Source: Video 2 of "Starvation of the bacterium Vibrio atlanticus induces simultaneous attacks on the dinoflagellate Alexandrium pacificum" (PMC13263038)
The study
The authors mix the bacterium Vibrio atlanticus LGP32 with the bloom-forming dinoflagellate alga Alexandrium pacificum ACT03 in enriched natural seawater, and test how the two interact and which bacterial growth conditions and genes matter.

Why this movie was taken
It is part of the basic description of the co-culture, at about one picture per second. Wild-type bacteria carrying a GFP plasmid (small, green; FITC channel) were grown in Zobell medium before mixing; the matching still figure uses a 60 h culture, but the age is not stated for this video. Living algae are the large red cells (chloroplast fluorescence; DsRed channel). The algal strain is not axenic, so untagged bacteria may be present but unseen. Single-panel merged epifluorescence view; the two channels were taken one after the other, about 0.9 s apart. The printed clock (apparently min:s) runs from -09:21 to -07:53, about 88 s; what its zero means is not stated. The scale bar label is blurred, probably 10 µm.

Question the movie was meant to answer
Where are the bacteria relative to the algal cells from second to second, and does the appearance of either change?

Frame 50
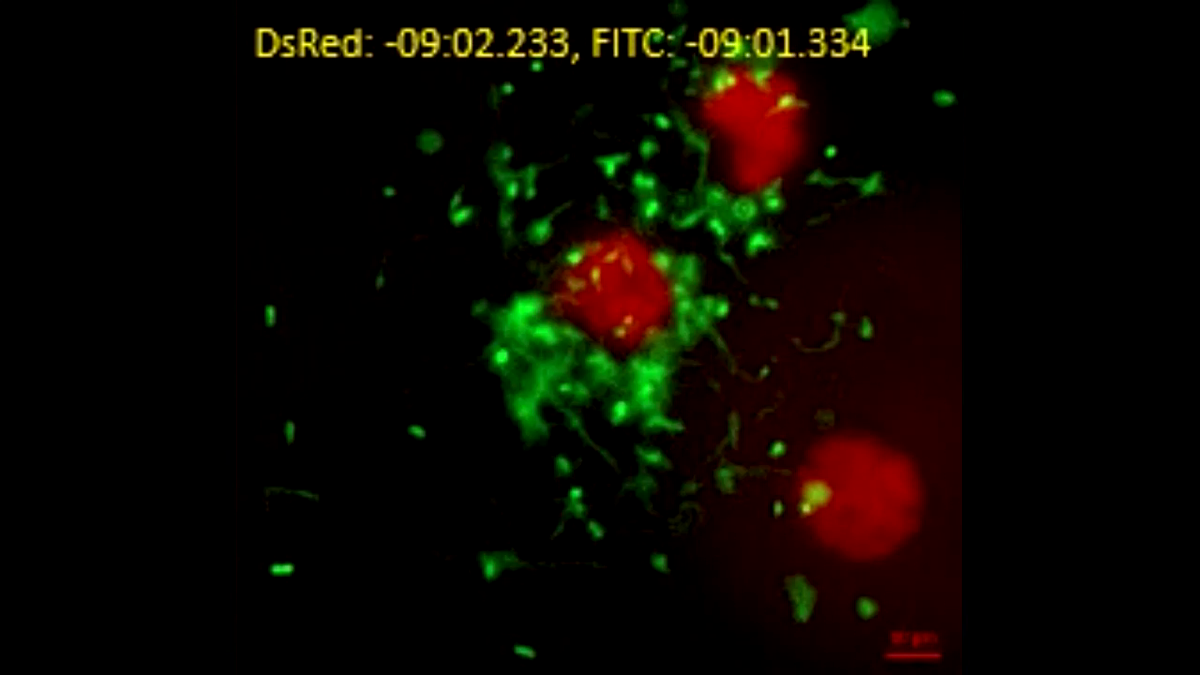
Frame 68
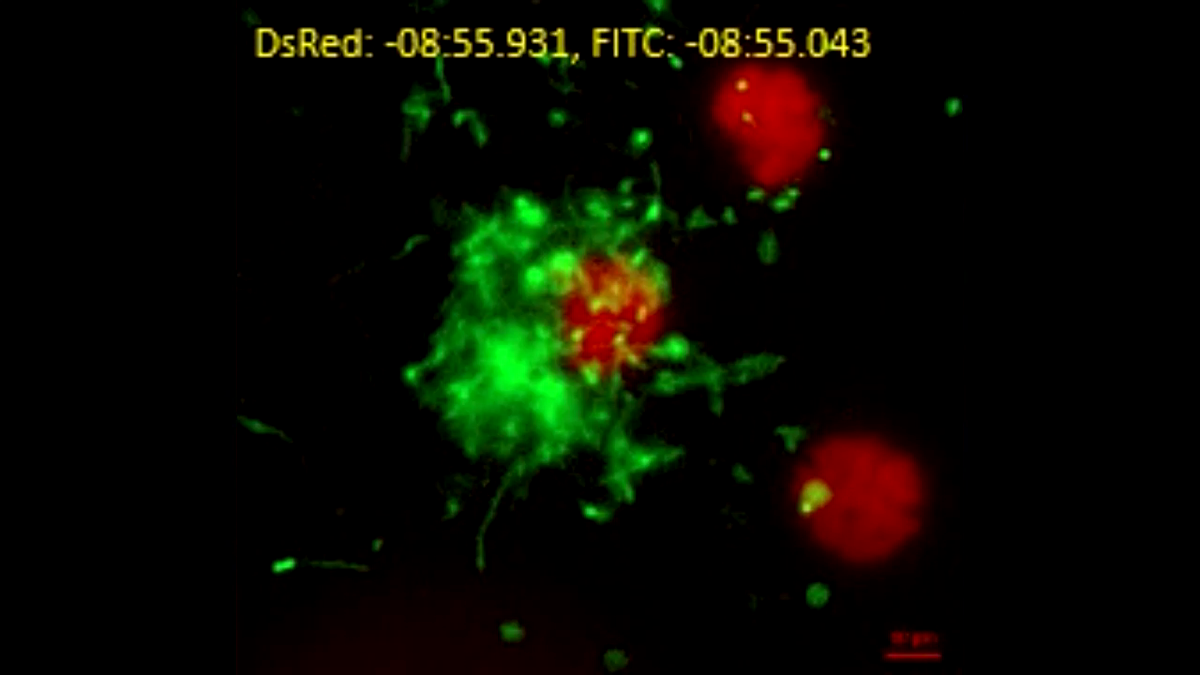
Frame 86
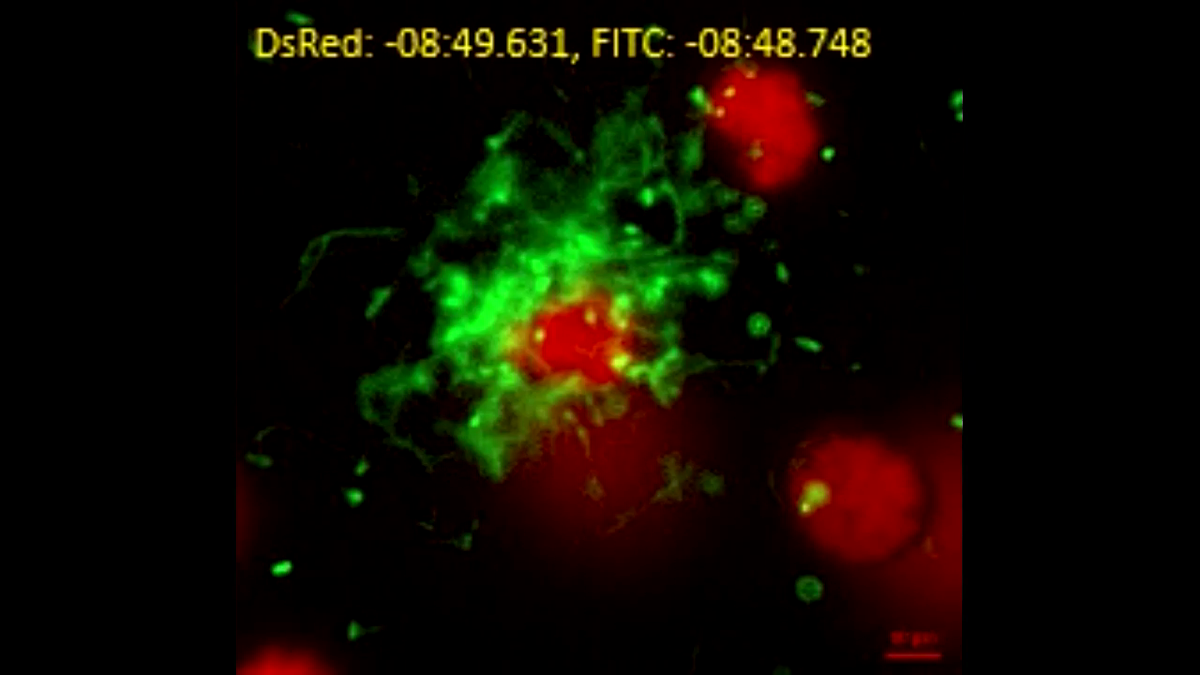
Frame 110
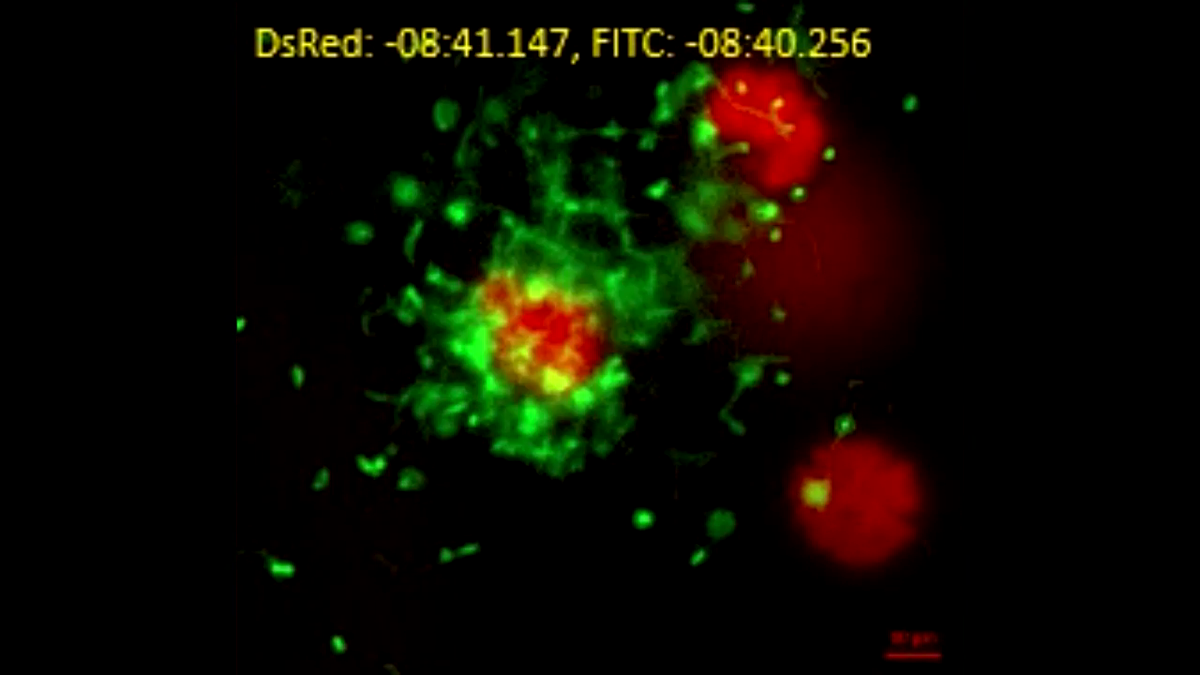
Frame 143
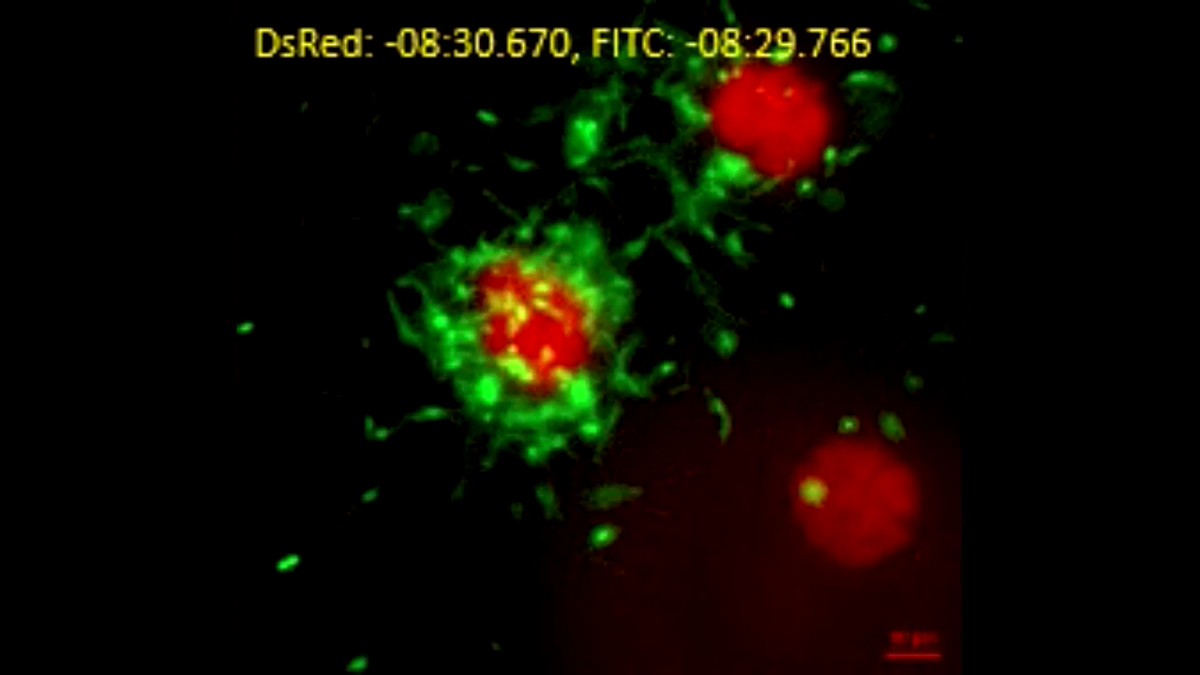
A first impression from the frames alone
Chlorophyll fluorescence rises in the two swarmed algae and stays high after the crowd thins. Seen: the middle alga is close to the third alga in brightness at the start, then brightens after the swarm arrives, and is clearly brighter at -08:01 when almost uncovered. The wedge-shaped alga also brightens, whereas the third does not. The notes put the rises at about 60% and 40-50%. Persistence on uncovered chloroplasts argues against GFP bleed-through. Established: blocked electron transport raises chlorophyll fluorescence yield. Inference: photosynthesis may be impaired within tens of seconds, well before visible lysis. Alternatively, the algae were already failing and attracted the swarm for that reason, or they moved into better focus.

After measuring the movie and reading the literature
Algae glow redder when bacteria swarm them
In 5 of 5 stalled algae seen both before and during a Vibrio swarm, the red chloroplast glow rose by about 80-140% over roughly a minute, while none of 9 unswarmed algae in the same two movies brightened; why it rises was not tested.

The first reader saw two swarmed algae brighten in red while a third did not. This holds, but its photosynthetic meaning could not be tested here. In Video 2 the middle alga is steady until the swarm builds; then its low-green core rises from about 134 to 205 and its whole-cell aperture doubles. The wedge-shaped alga, swarmed from the first picture, climbs from 132 to 188. The third stays at 123. When the crowd leaves the middle alga, green falls almost to background and red stays high. Bleed-through is too small to explain this, and the cell did not sharpen.

Video 1 repeats it. Four algae are seen before and during swarming, and all four brighten, by 80 to 141%; eight unswarmed algae changed by -21 to +2%. With the middle alga, that is 5 of 5 against 0 of 9. The rise takes about 40-57 s. Four of the five could be followed after the crowd thinned, and all four stayed bright.

Several results limit the claim. Two further Video 1 algae were already swarmed at the start: one was saturated and its small aperture gain faded, the other lost half its red. In two of four cells the first red rise seemed to precede the first green rise by about two pictures, so order of cause is open. One cell's aperture drifted down before its swarm. Three unswarmed algae dimmed by 16-21%.

A loss of fluorescence quenching is one reading: stationary algae are dim, newly arriving swimmers are bright, and attacked algae enter the swimmers' range. But the lit area also grew, by 12-25% in Video 2 against a 43-60% gain in brightness, and by more in Video 1, where saturation inflates it. Chloroplast swelling or spreading therefore contributes or may even dominate. The Methods give a 560-630 nm emission band, which is not the main chlorophyll peak. I rate the quenching reading at about 40% and swelling at about 35%.

The paper passages and Figs 2, 3 and 4 use red only as a sign of life and plot no intensity. The text cites Video 2 for empty thecae within 60 s, yet neither swarmed alga is empty at its end. The nearest work opened, on Alexandrium tamarense, reports photosystem II decline in bulk over hours, with raised NPQ, which would itself predict dimming. What remains as new is the one-minute brightening of single targets. Single-cell saturation pulses with DCMU, a chlorophyll-band filter and depth stacks would decide between the readings.

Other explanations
1. Chloroplast swelling, spreading or less self-shading before lysis (about 35% as the main cause; may act together with quenching loss). For: area growth above; notch and dark centre fill in. Against: area growth in Video 2 is smaller than the brightness gain; cell 9 keeps its ring shape.
2. Focus or rotation (about 7%). Against: aperture sums double, sharpness does not rise, 5 of 5 in one direction. Not closed without stacks.
3. GFP bleed-through or bacteria counted as red (about 3%). Against: rise remains at core green 0. It can add to core values at peak swarm.
4. Display or lamp change (about 2%). Against: third alga and most controls constant. Three Video 1 controls (1, 10, 11) drifted down 16-21%, so dimming under the lamp occurs in some cells.
5. Non-chlorophyll orange emission from dying cells (about 8%). Against: plastid pattern kept; already-green algae lose red (-15% to -34%).
6. Weak algae chosen for attack: not excluded as the reason for targeting (the paper notes flagella already lost), but core red did not rise before the swarm.

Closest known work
Nearest, opened in passages: PMC4585090, Deinococcus Y35 on Alexandrium tamarense: Fv/Fm falls within 4 h, rETR falls as with DCMU, NPQ rises. Same: an algicidal bacterium impairs photosystem II in this genus. Differs: bulk culture, hours, no single-cell brightness, and its NPQ rise points the other way.

PMC4304249, opened in passages: Vibrio BS02 supernatant on A. tamarense; Fv/Fm slightly lower within 1 h, significantly lower at 12 h. Same bacterial genus and algal genus; bulk and slower.

PMC9024950, not opened: Shewanella Y1 on A. pacificum, 24 h algicidal effect.
PMC10545909, not opened: single-cell saturation-pulse imaging, a suitable test.

Left as new: the roughly one-minute red brightening of individual algae under a swarm. That inhibited photosystem II can raise fluorescence is established. No paper found with the single-cell event in 8 searches of openly licensed titles and abstracts.

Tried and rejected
Swarm-side-first brightening by quadrant: no consistent pattern.
Stopping swimmers as a test of light-induced quenching: three short tracks, none informative.
Pure yield change with constant lit area: not supported, area grew.
General persistence: rejected, cell 16 lost half its red and cell 17's aperture gain faded.
Repeated frames, saturation, bleed-through, focus: checked; Video 1 cores reach saturation, so its core medians understate the rise and its half-peak areas are inflated.
Cells 3 and 19 are probably one alga tracked in two parts (linked by position only), so 19 is not counted.
A check failed on a missing module.

